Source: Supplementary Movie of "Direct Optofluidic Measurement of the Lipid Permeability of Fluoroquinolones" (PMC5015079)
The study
The authors mix giant unilamellar vesicles (cell-free DPhPC lipid spheres made by electroformation) with autofluorescent fluoroquinolone antibiotics in a T-junction microfluidic chip, and measure how readily each drug crosses the lipid membrane at pH 5, 6 and 7.

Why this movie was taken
The caption gives no details; it is probably an example of the raw recordings used for the measurement. The grey signal is drug autofluorescence under ultraviolet widefield illumination (60x objective); no separate vesicle dye is mentioned, and vesicles are detected by their contrast with the drug background. The chip lets two time points along the channel be seen in one field, so the two bright vertical bands are presumably two stretches of the same 40 µm wide channel. Which band is earlier, and which drug and pH are shown, is not stated. Recordings were generally made at 100 frames per second, with vesicles typically moving at about 1 mm/s; the movie's own timing is not given, and there is no clock or scale bar.

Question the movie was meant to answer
Can individual vesicles be seen passing each detection position, and how does the fluorescence inside them compare with their surroundings at each?

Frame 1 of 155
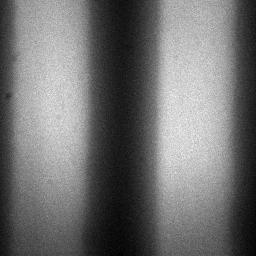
Fluoroquinolone molecules fill the channel outside the vesicles, and the experiment asks how fast they cross a bare lipid bilayer. Each giant vesicle is a DPhPC membrane around an aqueous lumen, with no porins, pumps or metabolism, so a drug molecule can enter only by dissolving into and diffusing through the lipid. From other work, fluoroquinolones carry a carboxyl group and a basic amine, and their uncharged form is thought to cross most easily. Acidic pH favours the protonated cation, which should slow entry, hence the comparison across pH 5 to 7.

After the T-junction mixes vesicles with drug, a freshly exposed vesicle should be a dark, drug-poor sphere in fluorescent solution. As drug leaks in, its lumen should approach the outside brightness, and small vesicles should fill fastest because they have more membrane per volume.

At this moment both channel stretches hold drug solution, which autofluoresces between the dark walls, but I cannot identify a vesicle in either. The gradual dimming along each stretch probably reflects uneven illumination, so a lumen must be compared with drug immediately beside it. The small dark spot at one wall lies at the channel's edge, and one frame cannot show whether it moves with the flow. This frame therefore gives the drug background, with no uptake to read yet.

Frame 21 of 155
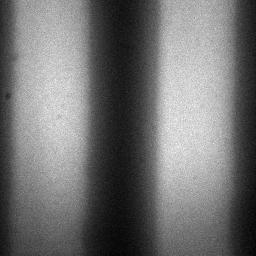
A giant vesicle has now been carried through one channel stretch, the one with the wall spot, and its lumen held less fluoroquinolone than the solution around it. It entered at one end by frame 8, stayed near the channel's midline and was leaving the other end at frame 18; by frame 21 only drug solution remained. The deficit shows that the DPhPC bilayer was intact enough to keep inside and outside from equalising.

The lumen looks grey rather than black, but that need not mean drug has entered, because widefield imaging also collects fluorescence from above and below the vesicle. Its contrast shows no clear change during transit, probably because crossing this short stretch takes too little time for measurable uptake.

Scaled to the 40 µm channel, the vesicle is roughly 20–25 µm across and moves about 10 µm per frame, matching 1 mm/s if playback preserves 100 frames per second. The wall spot stays put, so it is not a flowing vesicle. No vesicle appears in the other stretch, leaving uptake between positions unmeasured.

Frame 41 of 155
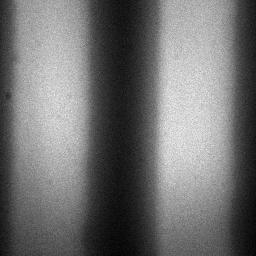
A second giant vesicle crosses the same channel stretch with its lumen still poor in fluoroquinolone, so a second bilayer is holding the drug back. It is well inside the stretch by frame 28, passes mid-stretch near frame 32 and is almost out by frame 38. At about 20 µm across and 11 µm per frame, it is slightly smaller and faster than the first. Its lumen stays about a third dimmer than the same spot without a vesicle. That fits diffusion through lipid: a sphere fills over roughly its radius divided by three times the permeability, or about 35 s for an assumed 10⁻⁵ cm/s, against roughly 0.1 s in view at 100 frames per second.

This vesicle trails a faint, drug-poor tail nearly 30 µm long, off to one side, which travels with it from about frame 29. It could be a lipid tubule or a string of tiny vesicles; a leak of drug-free lumen is less likely, because drug should refill so thin a streak quickly.

A small, faint dark body, probably a small vesicle, also appears in the other stretch from frame 36, moving the opposite way near the midline and a little faster than the large vesicles. At frame 41 it vanishes mid-stretch as the drug brightness steps, so the recording is probably cut there and the gap to whatever comes next is unknown.

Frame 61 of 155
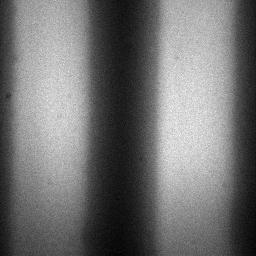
A giant vesicle now crosses the other channel stretch, and its DPhPC bilayer still keeps the lumen poorer in fluoroquinolone than the solution beside it. It is entering by frame 47, passes mid-stretch at frame 53 and nears the far end at frame 58, travelling opposite to the earlier pair; only drug solution remains by frame 61. A much fainter small body, perhaps a small vesicle that displaces little drug, follows it by about 40 µm.

The large vesicle measures about 22–23 µm and moves about 10.6 µm per frame, close to the first vesicle in the wall-spot stretch, yet its lumen is only about 17% dimmer than the same spot without it, against about 36% there. Because the recording seems to be cut before this passage, the elapsed time is unknown and could be far longer than the frame count suggests.

It may therefore be the first vesicle seen again after partial filling, though a similar vesicle or a difference in focus could give the same picture. Several vesicles with known travel times would be needed to turn the difference into a permeability.

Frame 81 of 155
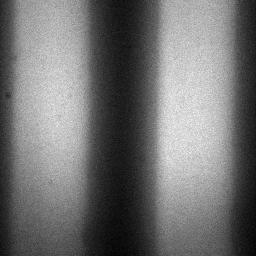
A second giant vesicle passes through the stretch without the wall spot, and its DPhPC bilayer still keeps the lumen poorer in fluoroquinolone than the surrounding solution. It is inside the stretch by frame 68, just short of the middle at frame 71, well past it at frame 74, and only its trailing edge remains at frame 78; drug solution alone is left by frame 81. Its deficit is faint, about 13%, and holds across the stretch with no clear filling.

Its size and pace offer a clue to identity. At about 20 µm and 11.1 µm per frame it is smaller and quicker than its predecessor here, just as the second vesicle in the wall-spot stretch (20 µm, 11.0 µm per frame) was smaller and quicker than the first. The same order of sizes and speeds suggests that the same two vesicles are being shown again at the second position, each with about 40–50% of its earlier deficit.

That match is an inference, and the spacing in frames cannot test it: the drug brightness flickers regularly from frame to frame, and that rhythm breaks just before and just after this passage, so it is probably a separate excerpt with an unknown delay.

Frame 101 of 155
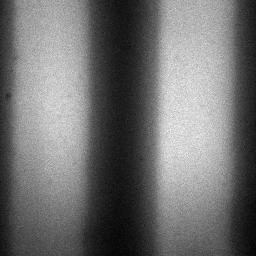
A third giant vesicle is carried through the stretch with the wall spot, its DPhPC bilayer holding back fluoroquinolone like those before it. It has begun entering by frame 84, is well inside by frame 88, mid-stretch at frame 91 and toward the far end at frame 94; only its trailing edge is left at frame 98. Its diameter is about 21 µm and its speed about 10.6 µm per frame, and its lumen, about 36% dimmer than the same spot without it, shows no visible filling.

All three vesicles here are more drug-poor than the two in the other stretch, at 33–36% against 13–17%. Probably this is the earlier position and lumens fill on the way, though focus or illumination could differ.

A small dark body, at most about 7 µm wide, follows off the midline from frame 95 and moves steadily with the flow at about 9.6 µm per frame, so it is probably a small vesicle. It displaces less drug and, at equal permeability, should fill sooner. It disappears mid-stretch between frames 100 and 101 while the drug brightness steps down. A flowing vesicle would not do that, so the recording is probably cut there, and intervals across the cut cannot be read as travel times.

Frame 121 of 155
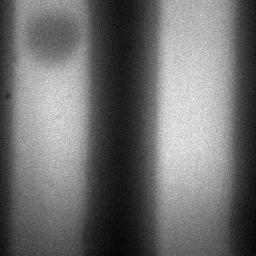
A third giant vesicle crosses the stretch without the wall spot and then a fourth enters the other, and each DPhPC bilayer still separates a drug-poorer lumen from the fluoroquinolone outside. The first, about 20 µm across, is entering at frame 102, mid-stretch near 108 and leaving at 114, at about 11 µm per frame. Its deficit is faint throughout, about 16%, like its two predecessors there. It resembles the third vesicle of the wall-spot stretch (21 µm, 36% deficit), so it is probably that vesicle again after an unknown, cut-out delay, with somewhat less than half of its deficit left.

The flicker of the drug brightness changes again at about frame 116, which suggests another cut before the fourth vesicle. That one appears at frame 118 and is larger, about 28 µm, and clearly darker. It displaces more drug through the channel depth: the deficits in the wall-spot stretch rise about in proportion to diameter, so its darkness need not mean lower permeability or less exposure. At equal permeability it should still fill about a third more slowly than a 20–21 µm vesicle.

The vesicles travel in opposite directions in the two stretches, as expected if one channel folds back on itself.

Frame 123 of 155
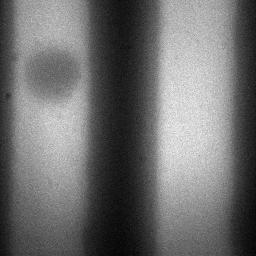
The large fourth vesicle is now fully inside the stretch with the wall spot, and its DPhPC bilayer keeps the lumen clearly poorer in fluoroquinolone than the solution around it. The vesicle advances about 10 µm per frame, similar to the smaller ones, and stays close to the midline with drug solution along both sides. It remains nearly round at about 28 µm, so the flow does not visibly deform it.

The lumen brightens slightly, but so does the drug beside it as both move into stronger illumination, so this is not evidence of uptake. Two frames would be only 0.02 s at 100 frames per second, against a filling time of nearly 50 s at the permeability assumed earlier.

The lumen shows no drug-rich rim. A small drug should diffuse across it in well under a second, so the bilayer is probably the slow step, although widefield blur could hide a thin rim. The other stretch contains no vesicle for comparison.

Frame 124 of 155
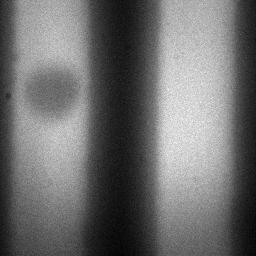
The large vesicle is carried on by the flow, and its DPhPC bilayer still holds back fluoroquinolone. It advances about 10 µm, stays round at about 28 µm, and its lumen remains as drug-poor relative to the adjacent solution as one frame earlier. At the permeability assumed before, one frame at 100 frames per second would close only about 0.02% of the drug difference, far below the image noise, so no change is expected.

The solution the vesicle has just left returns to normal drug brightness, with no dim trail behind it. The dark region therefore travels with the vesicle, as expected for a membrane-enclosed lumen; drug-free buffer leaking through a ruptured bilayer would probably leave a smeared streak. The absence of a trail also fits uptake too slow to deplete the nearby drug visibly. The other stretch still contains only drug solution.

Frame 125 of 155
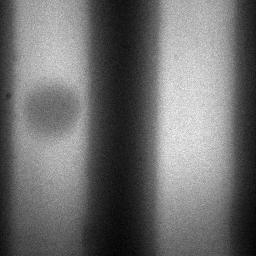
The large vesicle's DPhPC bilayer still holds fluoroquinolone back. The vesicle moves on by another 10 µm or so, stays round at about 28 µm, and its lumen is no closer to the brightness of the adjacent drug. Its pace is steady over these frames, as expected for a vesicle carried passively by constant flow.

At this size the vesicle leaves only about 5–6 µm of drug solution between its membrane and each side wall. That layer is still fluorescent, so the membrane remains bathed in drug on both flanks. A molecule this small should diffuse across such a gap in a few hundredths of a second, so the supply of drug outside is probably not what limits entry. Blur from the wall and the vesicle slightly dims these gaps, making them a less reliable reference than the open solution ahead and behind. The other stretch still contains no vesicle.

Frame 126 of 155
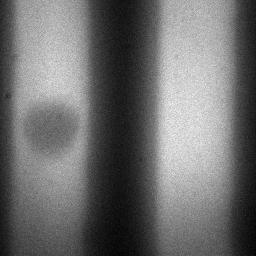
The large vesicle's DPhPC bilayer still excludes fluoroquinolone, and nothing suggests a change in membrane state. Flow carries the vesicle about 10 µm further along the midline at an unchanged pace. It stays nearly round, and its lumen remains clearly poorer in drug than the solution around it.

The vesicle is now past the best-lit part of this stretch, and the solution beside it is slightly dimmer than a frame ago, with no gain in lumen brightness relative to it. That supports the earlier reading that the slight brightening on the way in came from illumination: real uptake would keep narrowing the gap to the adjacent drug wherever the vesicle was. The remaining grey in the lumen could be drug already inside or fluorescence from solution above and below, and this frame cannot separate the two. The other stretch still holds only drug solution.

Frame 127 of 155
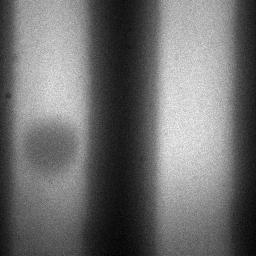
The large vesicle's DPhPC bilayer still keeps its lumen poorer in fluoroquinolone, with no sign of leak or rupture. Flow carries the vesicle about another 10 µm along the midline, and it stays nearly round at about 28 µm. The solution it has vacated is again at full drug brightness.

The trailing edge now stands out more than the leading edge, but this does not mean that drug is entering through the front. The vesicle spans a steep fall in illumination, so the solution behind it is brighter than the solution ahead. Drug entering unevenly would also probably spread through the lumen far faster than it crosses the bilayer. A fair estimate of lumen drug therefore needs the same spot in the channel with and without the vesicle, because the solution ahead alone would make the lumen seem fuller than it is. The other stretch still contains only drug solution.

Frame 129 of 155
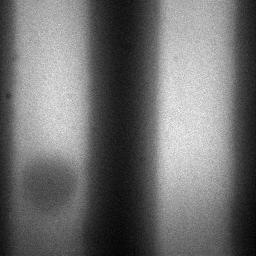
The large vesicle's DPhPC bilayer still holds fluoroquinolone back as flow carries it about 20 µm further in two frames, at the same pace and still near the midline. The vesicle stays round at about 28 µm, and the solution behind it regains full drug brightness.

The lumen has darkened, but this does not mean that drug is leaving: drug still appears more concentrated outside, so net diffusion should be inward. The solution beside the vesicle darkens too, as both enter weaker illumination. Photobleaching along the flow is an unlikely main cause, because vesicles travel in opposite directions in the two stretches, yet both stretches dim toward the same end. The lumen's fall with the illumination also suggests that its grey signal is largely excited fluorescence rather than a fixed camera offset, though drug inside cannot be separated from drug above and below. The other stretch still has no vesicle.

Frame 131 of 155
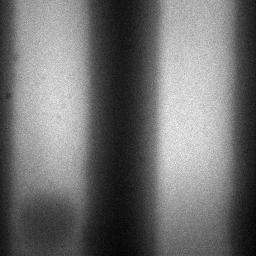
The large vesicle is nearing the end of its stretch, and its DPhPC bilayer still keeps fluoroquinolone scarcer in the lumen than outside. Flow has moved it about 20 µm in two frames, with its size, rounded outline and pace unchanged, and full drug brightness returns behind it. The brightness gap between lumen and flanking solution is smaller, but both signals fall in weaker light, so a smaller absolute gap need not mean drug has entered. Since appearing at frame 118 it has spent about 0.13 s in view at 100 frames per second, enough to close only about 0.3% of the drug difference at the permeability assumed earlier.

Relative to the same spots without a vesicle, its deficit has stayed at about 45–47% from frame 121 to frame 130. A filling large enough to halve a deficit, as suspected between the two stretches, therefore does not happen within a crossing and would need a much longer stay in the drug. The other stretch holds only drug solution, so this vesicle has no counterpart in view.

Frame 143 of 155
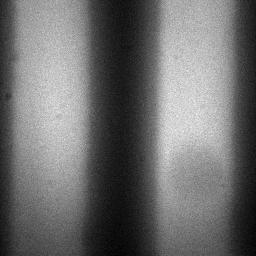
A large giant vesicle now offers the best comparison between the two positions: its DPhPC bilayer still keeps fluoroquinolone lower inside, but the deficit is much fainter than in the large vesicle just seen in the other stretch, about 21% against 46%. That dark one is nearly gone by frame 133 and absent by frame 135. The new one is entering the stretch without the wall spot by frame 139, and by frame 143 it is wholly visible, about 28 µm across and moving about 9.7 µm per frame.

Both size and speed equal those of the dark one, so displaced drug volume cannot explain the difference. This strengthens the idea that vesicles here are at the later position and have taken up more drug, although focus or membrane differences remain possible.

It is probably the same vesicle, seen again later. The few frames between the two passages do not argue against that: the drug brightness steps down between about frames 134 and 137, as it did where small vesicles vanished in mid-flow, so time has probably been cut out. At the permeability assumed earlier, losing about half the deficit would take roughly 35 s.

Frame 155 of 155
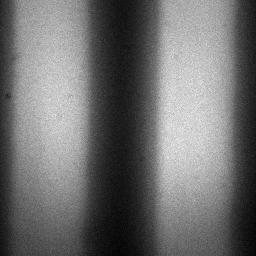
The last giant vesicle is carried out of the stretch without the wall spot, and its DPhPC bilayer keeps the lumen poorer in fluoroquinolone to the end. It passes the middle around frame 145–146, shows only its trailing edge at frame 153 and is gone by frame 155, leaving drug solution in both stretches. It stays round at about 28 µm, with no visible filling or leak. At nearly 10 µm per frame it is slightly slower than the smaller vesicles, probably because a wide sphere also spans slower fluid near the walls.

Each position has now shown four large vesicles, and in the same order: about 22, 20, 21 and 28 µm with the wall spot, then 23, 20, 20 and 28 µm without it, each pair with nearly equal speed. They are therefore probably the same four vesicles, each shown first with the wall spot, and the unequal frame gaps mean little because the recording appears to be cut between passages. In every pair the deficit falls to 41–48% of its first value. The consistent drop fits later, partial uptake. Permeability still requires the true travel time, the order of the positions and many vesicles.

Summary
Fluoroquinolone surrounds cell-free DPhPC vesicles, and with no transport proteins it can enter only by dissolving into and diffusing through lipid. Each vesicle's bilayer slows entry, so its lumen carries a drug deficit through the autofluorescent solution.

Both channel stretches begin with drug solution and no clear vesicle. Four large vesicles cross the stretch with the wall spot, mid-stretch near frames 13, 32, 91 and 126, and four cross the other, near frames 53, 72, 108 and 145, travelling the opposite way, as expected in a folded channel. Their diameters run in the same order at both positions (about 22, 20, 21, 28 µm and 23, 20, 20, 28 µm), as do their speeds of about 10–11 µm per frame. None visibly fills or ruptures during a crossing.

The movie appears to be a series of excerpts: small flowing bodies vanish mid-stretch between frames 40 and 41 and between frames 100 and 101, and the drug brightness or its regular flicker breaks there and between other passages. Intervals between vesicles are therefore not travel times. Only drug solution remains at frame 155. At 100 frames per second each crossing lasts about 0.1–0.2 s, probably too short for measurable uptake.

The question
Yes, individual vesicles are clearly seen passing both positions, for example frames 118–133 with the wall spot and frames 139–153 in the other stretch. Every large lumen is dimmer than the same spot without a vesicle: by 33–46% with the wall spot and by 13–21% in the other stretch.

The matching order of sizes and speeds suggests that the same four vesicles are shown at both positions, each with 41–48% of its first deficit left. That fits partial drug uptake between an earlier position with the wall spot and a later one. Identity is inferred across cuts, and focus, illumination or depth in the channel could contribute. The order of the positions, travel time, drug and pH are unknown, so permeability cannot be derived here. For scale, an assumed 10⁻⁵ cm/s would need roughly half a minute.

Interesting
The large vesicle at frames 124–127 leaves no dim trail and has no visible drug-rich rim. This could mean that the intact bilayer, rather than diffusion inside or outside, limits entry. I am moderately sure, since widefield blur could hide a thin rim. Confocal imaging, or adding a pore-forming protein to speed entry, would test it.

With the wall spot, the deficit grows nearly in proportion to diameter, so the large vesicle looks darker mainly because it displaces more drug through the channel depth. I am fairly sure. Smaller vesicles should also fill faster, but the four pairs show no clear size trend in the deficit left. Many more pairs with known travel times would show whether one exists.

The second vesicle trails a faint, drug-poor tail in frames 29–38, and small dark bodies flow through at frames 36–40, 52–62 and 95–100. The tail may be a lipid tubule and the bodies small vesicles, but nothing labels lipid here. A lipid dye would identify them and show whether detection by contrast misses vesicles already filled, biasing permeability estimates low.

